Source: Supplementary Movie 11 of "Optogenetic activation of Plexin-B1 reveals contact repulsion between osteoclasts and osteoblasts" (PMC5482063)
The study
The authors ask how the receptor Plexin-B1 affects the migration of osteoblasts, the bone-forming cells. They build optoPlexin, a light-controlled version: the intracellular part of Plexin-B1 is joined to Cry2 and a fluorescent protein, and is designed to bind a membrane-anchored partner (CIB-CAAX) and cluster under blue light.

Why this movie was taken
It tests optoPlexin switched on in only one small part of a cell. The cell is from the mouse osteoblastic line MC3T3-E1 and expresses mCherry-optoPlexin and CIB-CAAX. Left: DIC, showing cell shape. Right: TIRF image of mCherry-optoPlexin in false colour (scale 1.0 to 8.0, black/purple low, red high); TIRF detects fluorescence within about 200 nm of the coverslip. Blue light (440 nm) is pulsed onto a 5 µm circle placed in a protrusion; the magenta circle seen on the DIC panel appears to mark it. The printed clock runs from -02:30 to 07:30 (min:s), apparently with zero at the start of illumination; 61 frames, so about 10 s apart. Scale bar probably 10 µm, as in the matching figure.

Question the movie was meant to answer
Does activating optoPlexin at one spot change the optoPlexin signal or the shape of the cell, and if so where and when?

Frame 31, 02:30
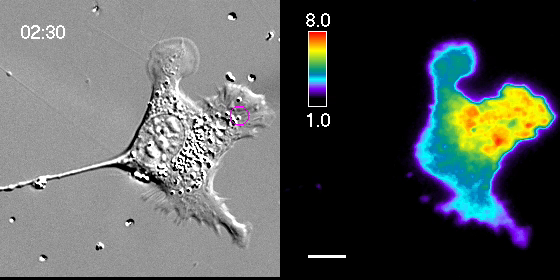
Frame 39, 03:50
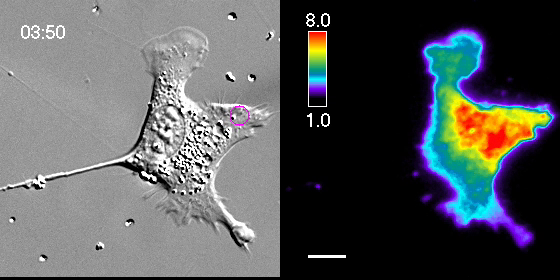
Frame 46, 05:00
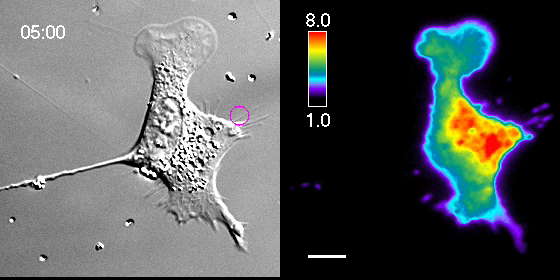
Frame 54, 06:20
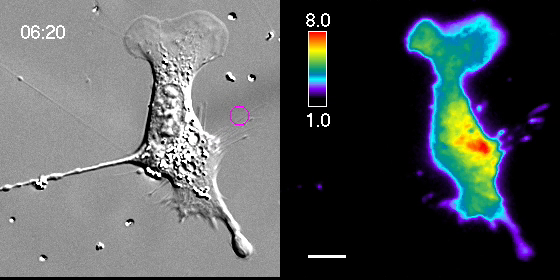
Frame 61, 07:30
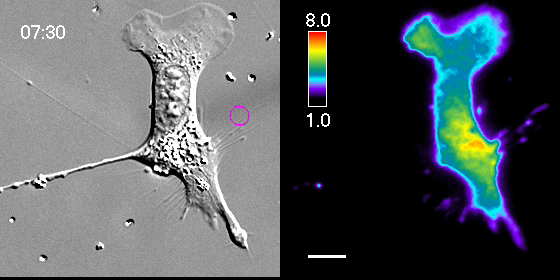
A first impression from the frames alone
A contact spot on the tail dims as the lit lobe reverses and returns when retraction ends. Frames: an isolated mCherry spot on the tail is clear through 01:40, nearly lost at 02:00, faint during the retraction, and distinct again by 06:50 to 07:30. Return of the signal argues against simple bleaching. Inference: tail tension may rise and lift this site out of TIRF reach when contraction begins, then relax as retraction ends. If so, the spot reports that a local stimulus is mechanically felt on the opposite side of the cell, tens of µm away. Focus drift or cytoplasm moving through the tail could give the same trace.

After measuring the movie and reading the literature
Tail spot vanishes when attached clump shifts
In one cell, a bright spot under a small clump on the tail vanished in a single 10-second step just as the clump shifted, then partly returned; most likely the clump moved off the glass and back, and a mechanical message from the lit front was not tested.

Two things were not tested and limit everything below: the height of the tail above the glass, and the cause of its movement. The claim rests on one spot in one cell, with one loss and one partial return.

What is seen. The spot lies under a refractile clump on the tail. It is steady before light and close to baseline at 01:40, then loses about 95% of its signal in one 10 s step. It recovers to a dim plateau by about 02:50, doubles at 06:40 and ends near 70% of baseline. Raw pixels agree. It is the only halving of the spot in 60 steps. The rest of the cell, a second contact, DIC sharpness and fixed debris do not change at that frame, so drift, focus and bleaching fail. The fluorescent speck suggested as a reference was overrun by the lobe at the critical time.

The clump's appearance changes more at the moment of loss than at any other step, and it steps back toward the cell two frames before the later rise. I therefore favour a local explanation: the clump rolled or lifted out of TIRF reach and later settled, about 70% likely. Three results weaken it. Seven of eight large clump movements caused no loss, the rise itself is not accompanied by unusual movement, and the overall correlation is weak (rho 0.30).

The proposed mechanical signal from the lit lobe is untested. Loss coincides with peak lobe area and the later rise with the end of shrinkage, which is suggestive but is only two events. Against it, net shrinkage had not started, the clump had drifted away from the cell body, and some signal came back during early retraction. In the one delPBD control movie opened, a tail-end contact also vanished in one frame without lit-lobe retraction, although that cell was itself moving off its tail. No identified tail contact in the four other movies was lost and regained; the automatic scan there left many objects unclassified, and its one movie-12 candidate was the passing cell body.

The paper does not discuss the spot. Fig. 4a shows it faintly at 0 min and not at 2 min, and Figs 5-9 do not plot tail contacts. The nearest paper opened, PMC5477492, measured traction spreading across cells after local RhoA activation; abrupt tail release is also known. What remains is a small, real, single-cell event of uncertain cause.

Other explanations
1) Tension from the lit lobe lifts the contact (first reader), 10%, untested. For: loss falls at peak lobe area (4936 px, frame 27) and the return step comes as shrinkage ends (1270 px at frame 56, plateau about 1216); spot and lobe area are anticorrelated in frames 27-61 (rho -0.71), but both are slow trends, so this has little weight. Against: 1 cell, 1 loss, 1 return; lobe not yet shrinking at the loss; clump displaced away from, not toward, the body; partial recovery during early retraction; single-step clump movements before light (6->7, 12->13); abrupt tail-contact loss in the delPBD control without lit-lobe retraction (1 of 1 control movie). That control does not refute it: its own cell body was moving away from its tail.
2) Cytoplasm or optoPlexin content moving along the tail, about 10%. Beads move toward the body in the kymograph and could shape the plateau; none explains a one-frame 95% loss.
3) Focus or stage drift, under 3%: DIC debris, second foot and whole-cell TIRF unchanged.
4) Bleaching, under 1%: one-step loss with partial return.
5) Compression or palette artefact, about 3%: raw RGB agrees and DIC changes in the same frame.
Remainder: unknown local change.

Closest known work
Nearest, PMC5477492 (opened): local optogenetic RhoA activation raises traction that propagates rapidly across the cell along stress fibres. Same: local light and the idea of a distant mechanical effect. Differs: force was measured there; here only one spot's brightness. What is left as new: one TIRF record of a tail contact lost and partly regained, cause unknown.
PMC10881163 (opened): says tail retraction in mesenchymal cells is rather abrupt and often passive, by adhesion release. Same: abrupt release. Differs: here partly regained and the tail stays.
PMC5309899 (opened): CRY2/CIBN RhoA activator raises traction locally; no tail contact in passages read.
PMC5482063 (source, opened): same movie, spot not discussed.
PMC6863396 (not opened; abstract): membrane tension and rear retraction.

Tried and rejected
Rejected as causes: drift and focus, bleaching, palette decoding.
Not usable: TIRF speck (80,230) in frames 17-37; UR debris registration in frames 23-36, both overrun by the lobe.
Came out weak or against: clump-step/spot correlation (rho 0.30); 7 of 8 large clump steps without loss; tail sideways position, no consistent relation; spot-lobe correlation not counted (slow trends).
Movie-12 candidate at (59,257), flagged as loss with later return: it is the cell body passing over and leaving that point, then faint remains; not a tail contact.

